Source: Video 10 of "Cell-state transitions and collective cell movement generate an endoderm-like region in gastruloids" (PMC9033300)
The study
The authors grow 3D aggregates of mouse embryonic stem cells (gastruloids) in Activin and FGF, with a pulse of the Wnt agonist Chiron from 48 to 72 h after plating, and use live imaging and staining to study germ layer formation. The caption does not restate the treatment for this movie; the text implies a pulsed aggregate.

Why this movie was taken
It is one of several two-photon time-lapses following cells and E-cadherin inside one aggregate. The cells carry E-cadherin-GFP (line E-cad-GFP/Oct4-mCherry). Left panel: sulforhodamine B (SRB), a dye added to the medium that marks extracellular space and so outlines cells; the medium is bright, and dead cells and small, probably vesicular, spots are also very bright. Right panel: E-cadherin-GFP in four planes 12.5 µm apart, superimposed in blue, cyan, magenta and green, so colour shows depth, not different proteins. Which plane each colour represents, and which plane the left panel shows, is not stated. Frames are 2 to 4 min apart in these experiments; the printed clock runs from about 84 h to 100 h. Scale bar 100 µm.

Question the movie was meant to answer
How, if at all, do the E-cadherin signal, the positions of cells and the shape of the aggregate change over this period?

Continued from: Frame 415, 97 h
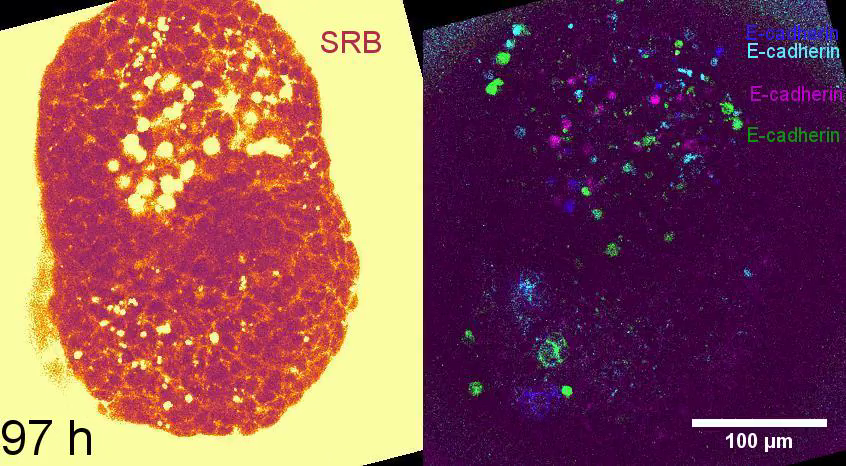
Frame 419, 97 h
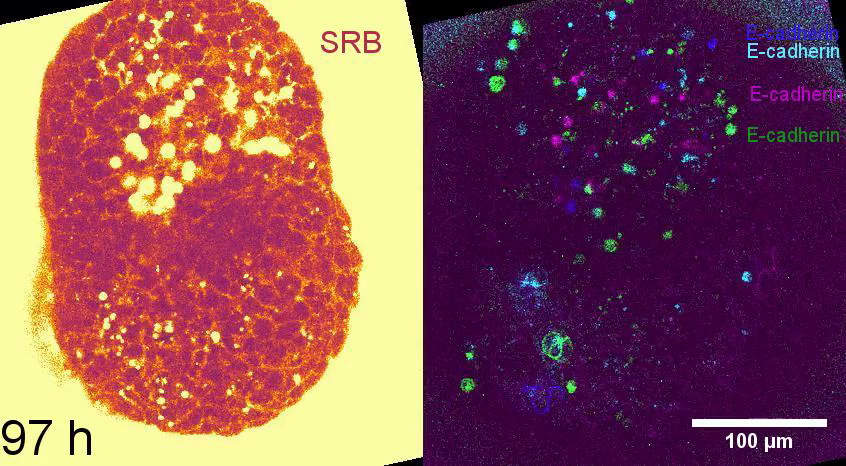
The gastruloid barely changes over these few minutes: the body hardly turns, and its blunt pole and one-sided core bulge persist. In this quiet spell the three E-cadherin groups at the pole keep their planes and shift together by only a few micrometres, which supports tipping as the cause of many earlier plane changes.

Within the ring, E-cadherin membranes that branch across the interior become clearer, strengthening the case for a small cluster of joined cells. The tip group also resolves from a diffuse patch into curved outlines. Cells may be adjusting their contacts, but a slight focus shift could do the same.

Dead cells keep their arrangement on the cap side. Those beside the compact dome press closer and partly merge in outline, perhaps because debris is packing together, while the small SRB bodies near the E-cadherin pole shift slightly relative to one another.

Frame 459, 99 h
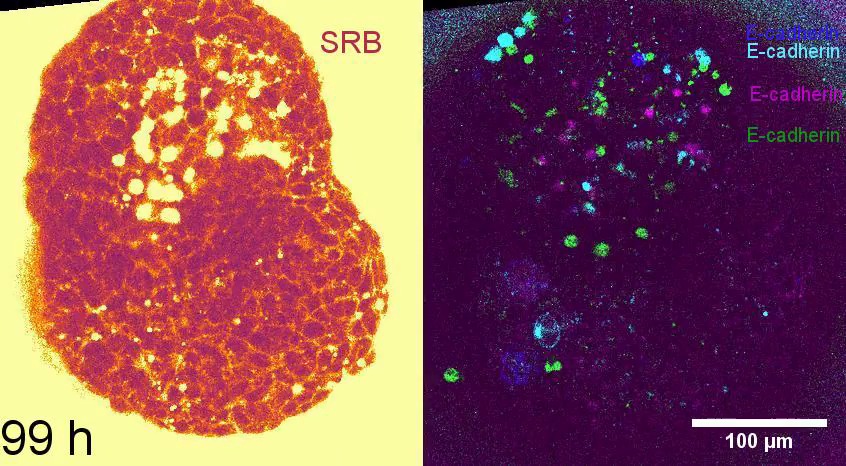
The gastruloid's core swells sideways rather than lengthening, so the aggregate becomes two lobes instead of a straight rod. The core widens steadily by about 30 µm, mainly at one flank, while its pole stays put. A notch deepens where the bulge meets the cap, beside the dead cells along the dome. A cohesive core rounding up against a less adhesive cap could produce this waist, as could tissue flowing to one side; a shift in depth may also expose a wider core.

The three E-cadherin groups do not stay at the tip. The ring moves from about 65 to 80 µm away from it and the tip group from about 25 to 50 µm, while the flank group hardly moves, so they draw together on the side opposite the bulge. They could be carried there as the swelling core pushes past, or pull toward one another. The ring changes plane midway and the flank group late, so drift in depth probably also occurs, and it may explain why the ring thins and its internal membranes fade.

SRB outlines cells along the bulging flank more clearly, suggesting looser packing there, while the dome stays compact. Small SRB bodies thin out near the E-cadherin groups.

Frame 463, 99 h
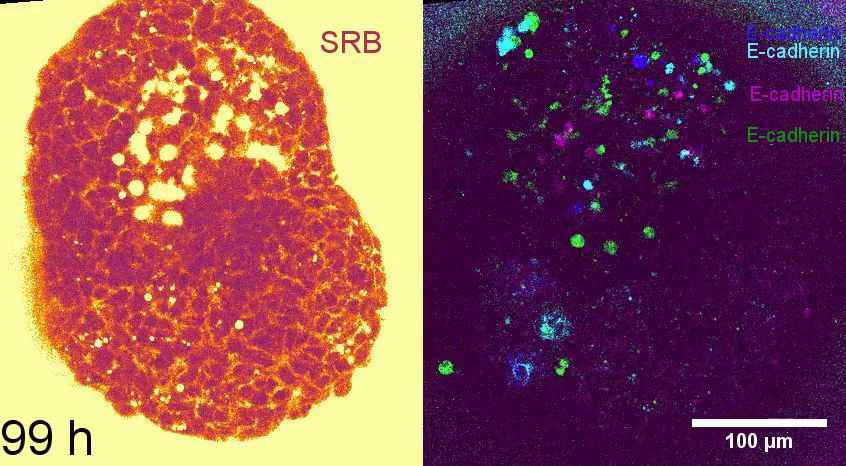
The gastruloid holds its two-lobed shape over these few minutes: the waist persists beside the dome and the core neither widens nor clearly lengthens, so the bulge is at least not a momentary fluctuation. Dead cells keep their arrangement along the dome, and the body hardly turns.

E-cadherin cells stay together on the side of the core opposite the bulge, but their outlines change. The ring first regains membranes across its interior, then becomes a speckled patch, while the diffuse tip group resolves into a small, sharp ring. Cutting a rounded cluster near its middle would give a ring, and grazing its surface a patch, so a small shift in depth probably explains both. Some bodies on either side of the cap also change plane, in differing directions, which suggests slight rolling. The fading of the ring's internal membranes noted earlier was therefore probably not junction loss. Real contact remodelling within the clusters remains possible, but their segregation from the rest of the core is unchanged.

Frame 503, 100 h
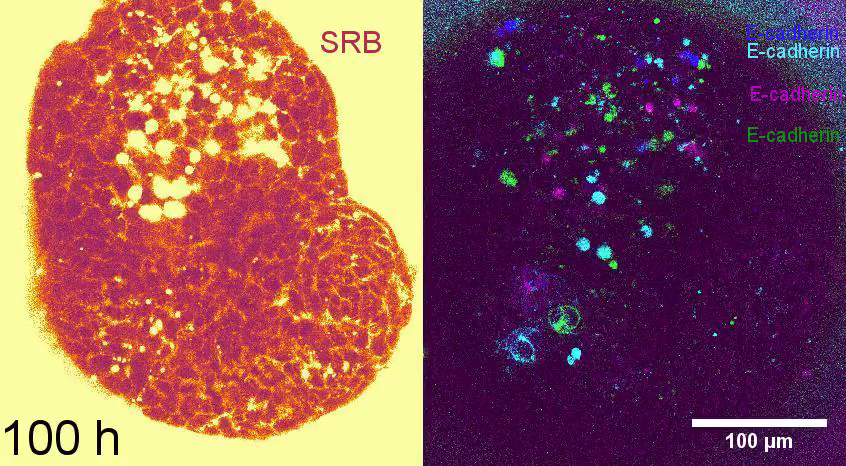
The gastruloid's core resumes bulging sideways. Its flank moves out by about 20 µm, mostly late, and the waist sharpens while the pole and opposite flank barely move, so this is lopsided growth or flow rather than elongation. SRB traces wider, curved seams through the bulge, with cells near its edge stretched along the surface, perhaps bent around a rounding mass. A new section could contribute, since the body rocks by several degrees each way.

The E-cadherin groups lie opposite the bulge, now about 70–115 µm from the tip, and the tip group closes on the flank group to about 45 µm, so the clusters keep gathering. The speckled ring regains sharp membranes that meet at a branch point, supporting joined cells inside it, and the tip group opens into a ring. The ring group and dying cells near the dome swap planes in opposite senses, but at different times, so tipping alone may not explain it.

Overall, a nearly round aggregate with a broad E-cadherin domain has become a lopsided, two-lobed body whose few strong E-cadherin clusters sit in the core half, away from both cap and bulge. Sorting is plausible, as is loss of E-cadherin elsewhere.

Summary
The gastruloid probably organises itself through differences in adhesion. At 84 h it is nearly round (about 205 by 225 µm), with E-cadherin joining a broad, compact core beside a looser, low-E-cadherin cap. SRB-filled dead cells gather in the cap and, by 86 h, along its border with the core; the area they fill in this plane rises about fourfold by 100 h. From about 85 h the E-cadherin domain shrinks almost steadily, from about 18,000 µm² to 10,000 µm² at 89 h and 2,400 µm² at 91 h, while its stars, rings and gaps come and go. The aggregate lengthens from the start, reaching about 340 by 220 µm at 95 h. The compact mid-core outlasts its E-cadherin signal, so something else probably holds it. After 95 h the pole blunts and one flank bulges, leaving two lobes by 100 h. The remaining E-cadherin clusters draw together, the outermost pair from about 105 to 45 µm apart, and end opposite the bulge, 70–115 µm from the tip. The body rocks until about 86 h, then turns mostly one way, by roughly two-thirds of a full turn by 100 h; this turning and tipping complicate all shorter-term changes.

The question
The movie answers this partly. Shape changes clearly: round at 84 h, oval at 86–89 h, elongated at 95 h and laterally bulged at 100 h, although cropping hides the late length. E-cadherin clearly goes from a broad network (84 h) to a few clusters (from 91 h) in the imaged planes. Bodies in the cap do not fade over those hours, which argues against uniform dimming or bleaching alone. Another two-photon movie of the study also thins to isolated E-cadherin rings, whereas a wide-field one keeps a polar domain to 96 h, so imaging depth and dose still matter. Cell positions are the weakest part. Dead cells stay mainly on the cap side and the clusters persist together, but living cells cannot be followed through rotation and changes of depth. The movie therefore cannot separate sorting of E-cadherin cells from E-cadherin loss elsewhere, or show what drives the shape change.

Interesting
1. The late bulge contains curved, nearly concentric SRB seams but little E-cadherin (100 h). A second cohesive tissue could be rounding up there, perhaps mesoderm using N-cadherin. The bulge is clear; its identity is a guess. Because mouse endoderm progenitors also gain N-cadherin while keeping E-cadherin (PMC8277579), staining should combine both cadherins with mesoderm markers, alongside whole-volume light-sheet imaging.

2. Dead cells persist near the cap–core border from 86 h. Cohesive tissue may exclude them, or border cells may die more often. I am fairly sure of the location, not the cause. A live caspase reporter combined with cell tracking would show where death begins.

3. E-cadherin cells form rings about 20–25 µm across (95 and 100 h), with small SRB spots nearby. They could be epithelial cysts, perhaps early endoderm, and some spots could be lumens rather than vesicles. Confidence is low, because sectioned clusters also look ring-shaped. FOXA2/SOX17, ZO-1 and podocalyxin staining in three dimensions would test this.

